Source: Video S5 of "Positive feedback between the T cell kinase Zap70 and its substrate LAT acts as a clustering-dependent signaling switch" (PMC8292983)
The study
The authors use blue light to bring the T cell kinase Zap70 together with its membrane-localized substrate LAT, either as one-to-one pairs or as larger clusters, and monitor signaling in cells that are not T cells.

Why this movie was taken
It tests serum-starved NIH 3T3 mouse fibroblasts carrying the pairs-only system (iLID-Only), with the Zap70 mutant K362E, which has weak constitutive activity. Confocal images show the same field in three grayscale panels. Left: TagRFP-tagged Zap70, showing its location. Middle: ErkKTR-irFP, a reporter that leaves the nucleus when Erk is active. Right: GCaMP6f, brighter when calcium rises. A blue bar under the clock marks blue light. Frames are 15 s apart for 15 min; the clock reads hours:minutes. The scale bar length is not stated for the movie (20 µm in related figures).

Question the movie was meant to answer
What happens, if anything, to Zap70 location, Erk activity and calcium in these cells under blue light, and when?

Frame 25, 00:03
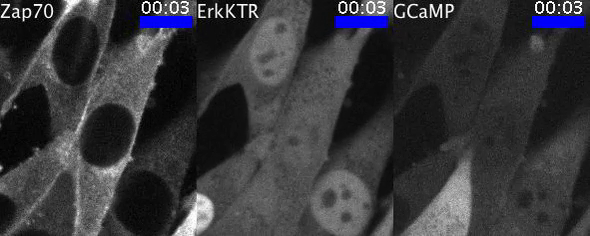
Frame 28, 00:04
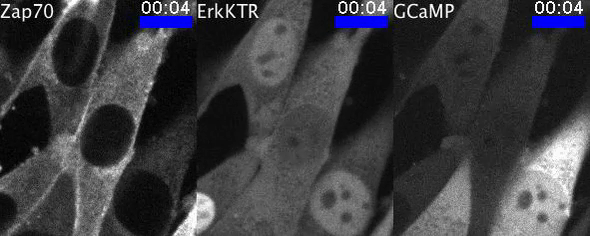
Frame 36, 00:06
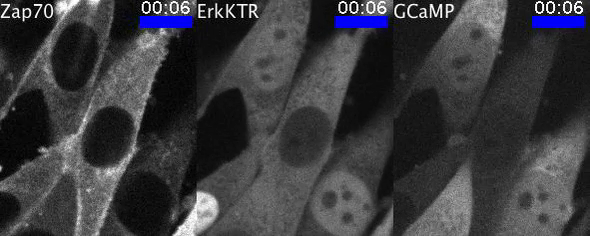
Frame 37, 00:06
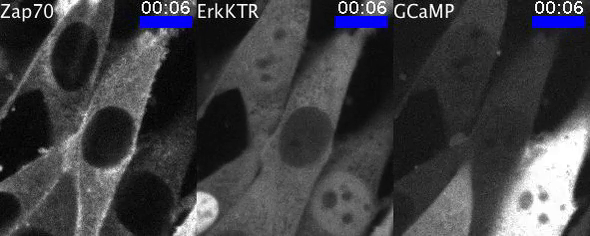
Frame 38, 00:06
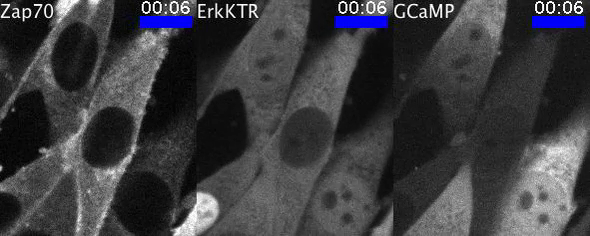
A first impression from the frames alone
Central cell's terminal bleb has its own calcium pulses. Seen: a rounded, Zap70-lined bleb at the tip brightens in GCaMP at frames 25 and 55, while the cell body is at rest, without a matching ErkKTR brightening. The signal fades but the bleb persists, so trapped sensor or volume does not explain it well. Known: local STIM-Orai1 entry occurs in expanding blebs of other cells (PMC7817837). Inference: a calcium-refractory cell may still have an independent compartment at its end.

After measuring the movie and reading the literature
A fibroblast tip bubble flashes calcium alone
A bubble about 3 micrometres wide at the tip of one fibroblast lit up with calcium once, for a single frame, while the rest of that cell stayed quiet; an earlier, weaker flash may be calcium left over from the cell's own pulse.

What is untested comes first. Nothing in the file tests the calcium source or whether the sphere is pinched off: there is no channel block, z-stack, bleaching or fast sampling. The claim rests on one sphere in one cell, with one clear event.

Under blue light the central fibroblast makes one large whole-cell calcium response (frames 21-24) and exports ErkKTR. At its tip a Zap70-lined sphere becomes recognisable at about frame 25 and persists.

At frame 55 the sphere's GCaMP goes from 47 to 119 and back to 46 in consecutive frames, against 47.0 ± 2.5 otherwise. The bright disk matches the Zap70 ring. ErkKTR, Zap70, ring radius and the cytoplasm around it do not step. Volume, focus or display change is therefore unlikely.

Frame 25 is weaker. The bleb brightens while the body falls, but its thickness-corrected level, 0.82-0.88, is near what the body held one frame earlier, 0.75-0.80. Leftover calcium, or the known calcium entry into expanding blebs, would do. I cannot count it as a second independent pulse.

The sphere is at least partly separate: in 2 of 2 small later rises (frames 62, 64) cytoplasm directly below gains 6 and 11 grey levels and the sphere 0 and 2. Against early separation, its site rose partly with the body in frames 21-24, when no clear ring is visible.

Comparisons limit the claim. In Video S3 a Zap70-ringed sphere ignores a neighbour spiking to 254 and keeps its ErkKTR level while both adjacent cells change, so closed bodies exist, but it never flashes. A bright oval beside the central cell does not flash either. That is 1 flashing body of 3. Video S4 has none to compare.

Ownership is open. Part of the tip is under the blue bar, and a detached fragment would behave the same. The lower-right cell also spikes at frame 55, but the sphere responds in only 1 of its 15 bright frames.

The paper samples one cytoplasmic spot per cell, plots per-cell totals for this cell line, and does not mention blebs. Nearest known is PMC7817837, expansion-linked calcium in blebs. What remains new is one flash in an old, steady sphere. The first reader's observation stands; "its own calcium pulses" should be cut to one clear pulse, cause and closure unknown.

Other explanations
1. Carry-over at frame 25 (bleb filled with calcium-rich cytosol, slow clearing): 0.5 for frame 25, near 0 for frame 55. For: thickness-corrected level in the bleb 0.82-0.88 is close to the body's 0.75-0.80 one frame before, then decays over about three frames. Against: core slightly above any body region measured at frame 24; the site itself rose from 0.57. Published expansion-linked entry is the other reading of frame 25.
2. Detached or overlying fragment, or bleb from an unseen cell above: 0.35. For: independence from the body at frames 62 and 64; part of the tip is under the blue bar; the lower-right cell also spikes at frame 55. Against ownership by that lower-right cell: it is above 80 in 15 of 42 late frames and the sphere flashes in 1 of these 15; chance of one coincidence is about 0.36; correlation excluding frame 55 is -0.34, and with the upper-left cell -0.38.
3. Volume, focus, light or display change: under 0.03 (other channels and surroundings flat).
4. Fluorescent debris in one frame: 0.04; matching ring centre and size argue against.
5. Brief membrane leak and resealing or stretch-gated entry: a mechanism within the main reading, not separable at 15 s.

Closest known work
PMC7817837 (opened, passages): GCaMP6s rises in expanding blebs of DLD1 cells by STIM-Orai1 entry; lower in retracting blebs. Same: calcium high in a bleb and not in the body. Frame 25 may be just this. Different: frame 55 is about 7 min after the bleb appears, at constant fitted radius, in a fibroblast with optogenetic Zap70/LAT.
PMC13083957 (opened, passages): same expansion-linked rise, CaMKII, also Walker256 cells; the passages returned describe no flash in a static bleb.
PMC12540046 (opened, passages): organelle-bearing detached blebs as autonomous bodies; no calcium passage returned.
PMC7007555 (abstract only): blebbing under load needs extracellular calcium, Dictyostelium.
Left as new: one calcium flash in one long-lived, non-expanding bleb-like sphere that ignores its surroundings. Not found in 9 title and abstract searches, which is limited coverage.

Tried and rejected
Volume, focus or light change (rejected by flat ErkKTR, Zap70 and surroundings). Coupling to neighbour spikes (1 of 15). More pulses after frame 30: none clear except 55; a small one at 52 (z 2.6) not counted. Carry-over at frame 25 tested by GCaMP/ErkKTR: not rejected. ErkKTR as a closure test in the main movie: spoiled by bleb movement. Left-side oval as a second example: steady 65-70 in frames 28-71, no flash, no clear Zap70 ring, and its region rose with the body in frames 21-24. S3 sphere: residual after regression on its neighbour at most 4 grey levels (SD 1.2), at frame 23 when the neighbour spikes, so no flash of its own. Compact-flash detector: frame 55 ranks first and frame 25 is recovered; many other hits are field edges, whole-cell spike borders or moving specks. First ring tracker locked partly onto the label bar and is not used.

